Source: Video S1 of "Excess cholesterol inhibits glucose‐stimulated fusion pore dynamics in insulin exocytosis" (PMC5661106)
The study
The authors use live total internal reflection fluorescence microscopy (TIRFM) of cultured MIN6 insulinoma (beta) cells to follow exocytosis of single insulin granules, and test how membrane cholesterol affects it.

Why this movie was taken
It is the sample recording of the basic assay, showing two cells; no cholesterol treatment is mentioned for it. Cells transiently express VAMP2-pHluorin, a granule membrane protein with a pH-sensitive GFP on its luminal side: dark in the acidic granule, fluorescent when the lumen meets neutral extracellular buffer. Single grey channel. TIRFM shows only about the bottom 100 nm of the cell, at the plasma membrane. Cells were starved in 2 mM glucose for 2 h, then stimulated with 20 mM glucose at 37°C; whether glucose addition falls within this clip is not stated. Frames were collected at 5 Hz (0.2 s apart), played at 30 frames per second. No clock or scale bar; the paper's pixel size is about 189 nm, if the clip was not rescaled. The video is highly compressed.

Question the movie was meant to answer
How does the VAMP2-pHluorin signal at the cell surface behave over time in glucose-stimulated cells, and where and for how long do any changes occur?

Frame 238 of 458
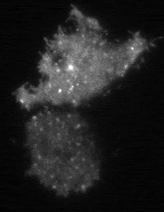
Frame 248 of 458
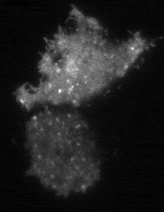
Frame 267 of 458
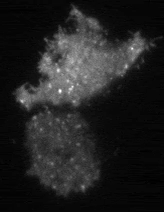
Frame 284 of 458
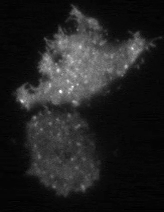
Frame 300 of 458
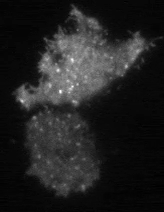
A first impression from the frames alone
Clear fusions in the upper cell come at nearly even intervals of about 8.5 s. The noted onsets of the clear fusions are near frames 237, 279, 323, 365 and 407, giving gaps of about 42, 44, 42 and 42 frames (8.4-8.8 s at 5 Hz). The probable fusion in the uppermost process follows near frame 446, after about 39 frames. The sites are micrometres apart, so one reopening granule cannot explain the rhythm; a cell-wide signal would be needed. Beta cells are known to show glucose-driven electrical bursting and calcium oscillations, some with periods of seconds to tens of seconds, so one or a few granules per calcium pulse is a plausible guess. Weaker probable fusions near frames 286, 318 and 356 fall loosely near the same beat, but one near 423 does not. The pattern was found after the fact, from few events in one cell, with onset times good to only a few frames.

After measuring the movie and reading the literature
Evenly spaced insulin granule fusions: probably chance selection
In one insulin-secreting cell the six strongest granule fusions in the second half of a clip come about every 8.4 seconds, but four of eleven fusion-like detections in that window fall off this beat, and no other cell that could be tested shows it convincingly, so the apparent clock is probably chance selection.

The deciding test, calcium or voltage recorded with the fusions, cannot be run on this single-channel clip, and there is no untreated replicate. What can be judged is the timing.

Upper-cell fusions were found blind, as abrupt local brightenings, and scored for spread into surrounding membrane. All six claimed events are there and look like real fusions: a dark site lights up, then a halo expands and fades. Onsets at 237, 279, 323, 365, 407 and 446 fit an 8.4 s beat to within two frames, at sites micrometres apart. Nothing in the file (24-frame keyframes, drift, background) has that period. The timing as listed is right.

It does not describe the cell as a whole. Of 11 scored detections after frame 230, seven are on the beat and four are off; 420 and 423, which spread visibly, are nearly in antiphase. Earlier, 58 is well off the beat and 33 moderately so, and 33 has more integrated gain than three of the six. Three of the four preceding beats are empty; the fourth has only a faint event at 193. All 11 together are no more even than random (CV 0.79, p 0.32). A scan that pays for choice of period and cutoff gives p 0.07-0.43 over the full clip, and 0.19 or 0.03 in the post-hoc window.

Several results go the other way. A six-event run this even is rare, p 0.0001-0.0007, after allowing many cutoffs; it passes with one of three rankings, and would pass with a second if two simultaneous detections at 323 were merged (inference). Phase concentration at 42.5 frames persists at nearly every cutoff (p 0.001-0.018), and 41-45-frame pairs are in excess in both cells, but period and window came from the same data. The scan has only 23% power for six on-beat among seven random events, so a partial rhythm remains possible.

Independent support is missing. The neighbour shows no phase relation. Surface signal away from fusion sites has no convincing 42-frame component. Neither cell region of Video S3, the only other testable movie, is rhythmic, though it is cholesterol-loaded.

The paper neither reports nor plots cell-wide intervals: Fig 1C is binned by minute and Fig 4 and S1 concern spatial clusters. Fast oscillations that drive release are established, and MIN6 cells show repetitive release-linked lipid spikes (PMC4946917). Even a true rhythm would be a new case of a known kind.

Verdict: real fusions in one cell, correctly timed, most likely selected afterwards into an apparent beat. A genuine pacemaker gets about 15-18%.

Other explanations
1. Single-cell calcium/electrical oscillation of about 8 s, each pulse releasing one large granule (about 18%). For: tight spacing of the strongest six; sites micrometres apart; fast beta-cell oscillations are established (PMC8021717, PMC3855743); 41-45-frame pair excess in both cells (post hoc). Against: no calcium channel in the recording; upper-cell surface signal away from fusion sites peaks at 56 frames, with the 42-frame amplitude only at the 88th percentile; off-beat fusions are just as genuine. Weak support: upper-cell sharpness peaks at 43.6 frames (97th percentile) but includes the fusion sites, so is circular; the lower cell's mean signal peaks at 44.9 frames (its 42-frame amplitude at the 84th percentile) and also includes its own fusions.
2. Regular spacing from refractoriness or granule supply (about 3%). Against: gaps of 3, 6 and 10 frames across the cell; a gamma-3 process rarely gives such a run (p 0.0007).
3. Codec, stage, focus or splicing artefact (under 2%). Keyframe period 24, drift at most 0.1 px, no jumps; events spread like real fusions.
4. Pulsed solution or shared forcing (under 2%). Lower cell not phase-locked; Methods describe one bath addition of glucose, no perfusion.
5. One granule reopening (under 1%). Six sites 1.9-14.2 um apart.

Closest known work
Nearest: PMC4946917 (opened by keyword). Glucose-stimulated or depolarized single MIN6 cells under TIRF show repetitive brief (<10 s) diacylglycerol spikes caused by ATP co-released at exocytosis. Same: cell line, TIRF, repetitive release-linked signals. Differs: indirect readout; no even ~8 s interval in the passages read. All that would be left as new is the even spacing of individual granule fusions at separate sites, which is not established here.
PMC8682964 (opened by keyword): review; fast bursting with a period of tens of seconds, each active phase evoking exocytosis. Same: proposed driver. Differs: no single-granule timing.
PMC3855743 (opened by keyword): slices at 12 mM glucose, membrane-potential oscillations of median duration about 2 s with calcium. Differs: coupled islet tissue, no exocytosis imaging in the passages read.
PMC8021717 (opened by keyword): fast calcium oscillations of a few seconds on a slow component. Differs: no exocytosis imaging in the passages read.
PMC3913683 (opened by keyword): MIN6 synaptophysin-pHluorin TIRF of synaptic-like microvesicles; no rhythm in the passages read.
PMC7985533 (abstract only): oscillatory insulin secretion in vivo.
PMC5132000 (abstract only): time-to-event statistics for exocytosis imaging.

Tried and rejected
Codec keyframes, duplicates, splices, drift and background periodicity: none match 42 frames. Cell-wide surface signal as a hidden pacemaker trace: no convincing 42-frame peak away from fusion sites. Lock between the two cells by circular shift: none. Excess of 41-45-frame pairs in both cells and the lower cell's even gaps at its loosest cutoff (CV 0.38, p 0.005): post hoc, dependent on weak detections and lost at stricter cutoffs, so not relied on but counted against my reading. S3 as replicate: no rhythm, but drug-treated and crowded with compound structures.

